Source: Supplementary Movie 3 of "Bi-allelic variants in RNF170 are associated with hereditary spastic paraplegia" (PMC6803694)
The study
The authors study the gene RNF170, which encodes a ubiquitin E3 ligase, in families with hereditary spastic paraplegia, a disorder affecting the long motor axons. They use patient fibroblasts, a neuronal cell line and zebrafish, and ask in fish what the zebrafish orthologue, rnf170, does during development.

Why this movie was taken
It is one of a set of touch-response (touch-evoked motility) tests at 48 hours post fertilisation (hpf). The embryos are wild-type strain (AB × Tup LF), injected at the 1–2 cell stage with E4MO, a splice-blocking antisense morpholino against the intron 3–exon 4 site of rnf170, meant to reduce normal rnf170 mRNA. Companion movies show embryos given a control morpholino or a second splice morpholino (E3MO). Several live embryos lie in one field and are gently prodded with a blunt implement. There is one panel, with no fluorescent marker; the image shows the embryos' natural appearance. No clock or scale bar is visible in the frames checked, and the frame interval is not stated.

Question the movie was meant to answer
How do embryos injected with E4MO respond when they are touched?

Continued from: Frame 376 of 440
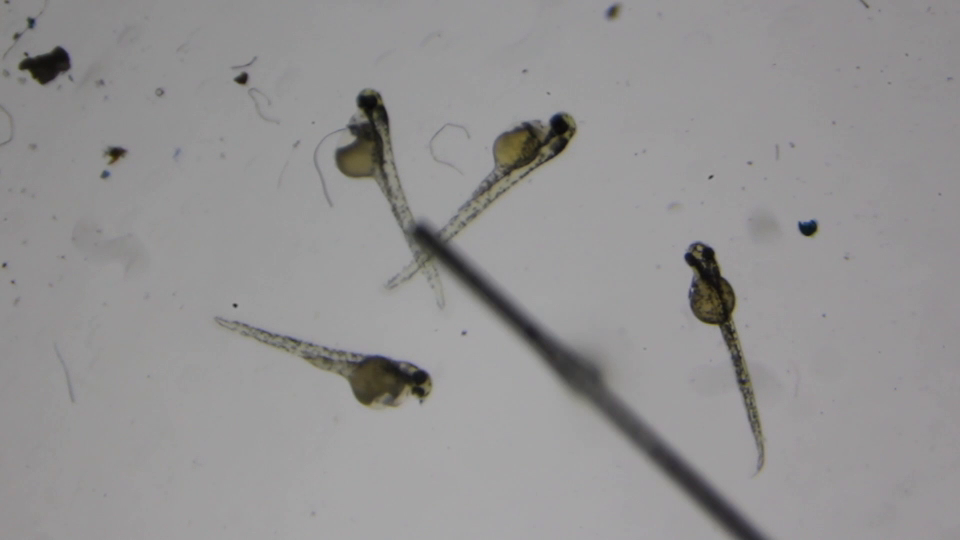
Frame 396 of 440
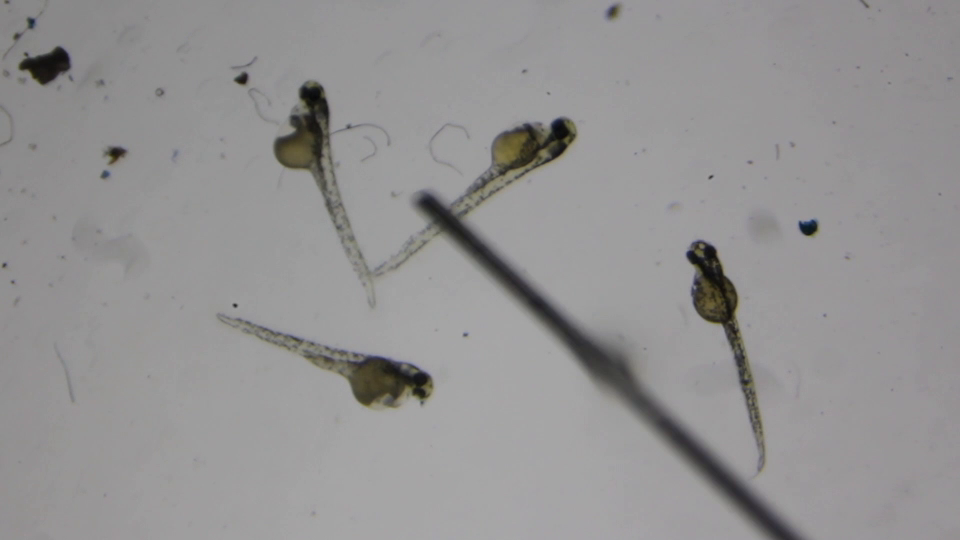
The first and second morphants, whose tails are crossed, again answer touch without swimming, so their earlier failures repeat. The probe contacts the second on its mid-trunk, in Rohon-Beard territory, and lifts off with no visible bend. When it returns and advances, that fish blurs along its whole length and shifts about a quarter of a body length sideways, in the direction of the push, dragging the first fish's tail along. It comes to rest as the push ends, trunk nearly straight, which fits passive displacement.

The probe then draws back across the first fish's trunk. Only its trunk and tail blur, while head and yolk stay sharp and in place. A weak tail flick is possible, but release or drag by the probe is likelier, because the tail straightens and stops without further beats. Brief twitches could be missed. The third and fourth morphants, untouched, stay at rest. With the fourth's failures just before, three of the four fish have now been touched repeatedly without a swim.

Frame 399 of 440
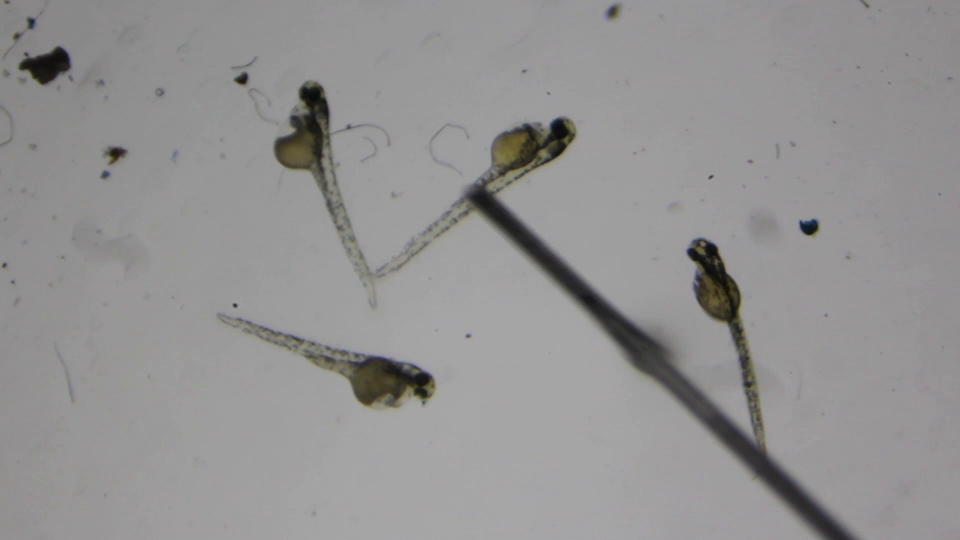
The morphant under the probe still produces no visible motor response as the tip slides forward along its trunk to just behind the yolk. Each new patch of skin along that path should recruit fresh Rohon-Beard endings, so adaptation to steady pressure is a poorer excuse here. Even so, the trunk stays straight, and head, yolk and tail remain sharp and in place. Because the body is not dragged along either, the touch may be very light, or the probe may be passing partly above the fish.

The probe's shaft now also crosses the tail tip of the third morphant, the one that swam earlier. That fish shifts only very slightly, without a bend or tail beat, which fits drift or a faint nudge. Its silence is not yet a failed retest, since contact is uncertain and only a few frames have passed. The other two fish do not move.

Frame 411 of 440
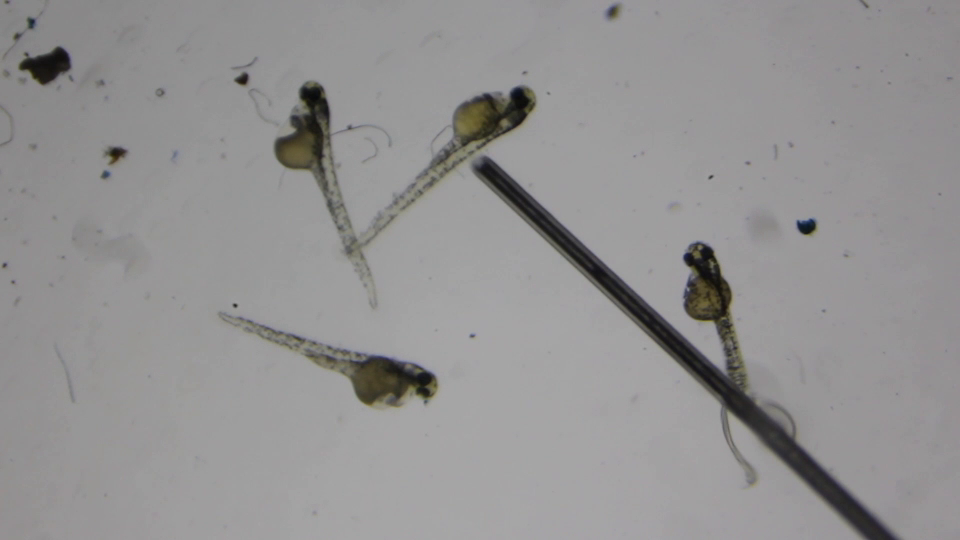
The probed fish, the first morphant, still fails to turn a fresh touch into swimming. It stays straight and still as the tip backs away from its trunk, then blurs along its whole length when the probe returns just behind the yolk. Within two frames it is sharp again, trunk straight, about a fifth of a body length away in the direction of the push. Whole-body displacement that ends so quickly fits a shove better than alternating contractions, though a brief twitch could be hidden in the blur.

The third morphant, the earlier swimmer, seems to bend its trunk and tail under the shaft, but this is probably mostly distortion by the curved water surface around it: the yolk's outline is pinched at the same time, and the tail's curve moves with the ring and flips sides as the ring passes over it. A weak flick cannot be excluded, but no swim bout follows; contact is too uncertain for a fair retest. The other two fish stay at rest apart from small passive shifts.

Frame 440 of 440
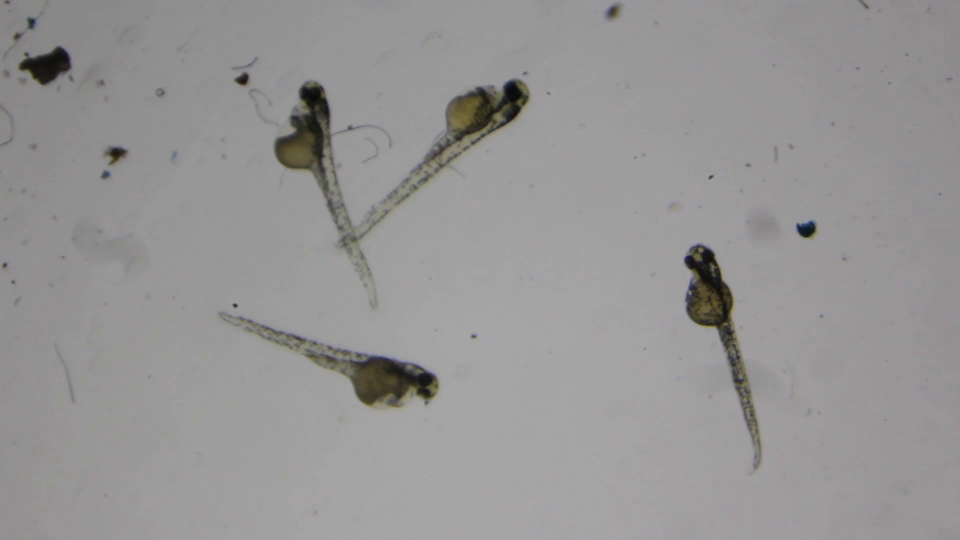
The third morphant, the only fish that swam, gives no visible response in what looks like its retest. The probe lifts away past its head, leaving the tail straight except for its tip, then returns and its tip lies over the trunk just behind the yolk, in Rohon-Beard territory. The fish keeps the same place and straight trunk before, during and after. Its earlier bout lasted many frames, so a repeat would probably show, though a single twitch could be missed. Because the body is not even nudged, the touch may have been too light; otherwise its escape circuit may respond unreliably, or have habituated. Control-morpholino fish in the companion movie also sit through some contacts, so this one silence means little.

The other three stay at rest, apart from a slight passive shift as the probe leaves.

Overall, E4MO fish mostly fail to escape touch, yet one could swim, arguing against uniform paralysis. Control-morpholino fish, once they respond, bolt from view within a few frames, which none of these four does. Whether rnf170 loss is responsible, and at which step, cannot be read from this movie.

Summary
In wild-type zebrafish at 48 hpf, touch excites trigeminal or Rohon-Beard neurons, which drive hindbrain and spinal circuits; motor axons then make the trunk muscle bend and swim the fish away. Here four E4MO morphants were prodded (frame interval unknown). The first was pushed without a clear escape (about frames 16–99), and the second likewise (99–128). The third folded into a U around frame 155, then beat its trunk from side to side, looped through slightly more than a full circle and stopped by about frame 221. The fourth, knocked round as the third began to move, lay under the probe from about 175 and was shoved repeatedly until about 372 without swimming.

The first and second were prodded again from about 376 to 411, with no swimming. The swimmer gave no visible response to a light, uncertain retest (about 430).

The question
E4MO embryos mostly respond poorly to touch: three of four were displaced without a clear escape, while one swam actively along a short, looping path. In the companion control-morpholino movie, fish may sit through several contacts, but those that respond typically leave the view within about two to four frames. The swimming morphant stayed in view for some 65 frames of movement and ended about one and a half body lengths from where it folded. This supports a reduced escape, if the two movies run at similar rates. Failures are best shown in frames 56–61, 115–128, 225–372 and 376–411, and the active response in 155–221. Brief twitches could be hidden by blur, contact strength varied, and four fish are few. Nothing here tests whether reduced rnf170 is the cause, or whether sensory neurons, central circuits, motor axons, synapses or muscle fail. That needs scoring alongside the E3MO and control fish, a splice check and mRNA rescue.

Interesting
First, one fish swam while its siblings did not, suggesting variable knockdown or differences in touch site; it was touched around the head as well as the trunk. The difference is clear, its cause uncertain. Its rhythm circuit could alternate left and right, yet it circled and broke into a tight one-sided bend around 202–205, so steering or balance between sides may be poor. Score calibrated head and tail touches blind, then measure rnf170 splicing in each fish.

Second, the swimmer lay on its side before its bout but rested back-up afterwards (226, 376, 440), while the others stayed on or near their sides. Muscle tone or balance reflexes may survive better in this fish, or it may have landed so by chance. Confidence is low; test vestibular righting and record motor-nerve activity.

Third, the space between head and yolk looks roomy in some fish, most visibly the second and fourth (1, 159, 376), and the yolks look rounder and bulkier than in the control movie. Mild pericardial swelling, developmental delay or morpholino toxicity could explain this and might itself weaken movement. Confidence is moderate that the fish look different, low on the cause; measure heart rate, pericardial and yolk area against staged controls, with p53 suppression and a genetic mutant.

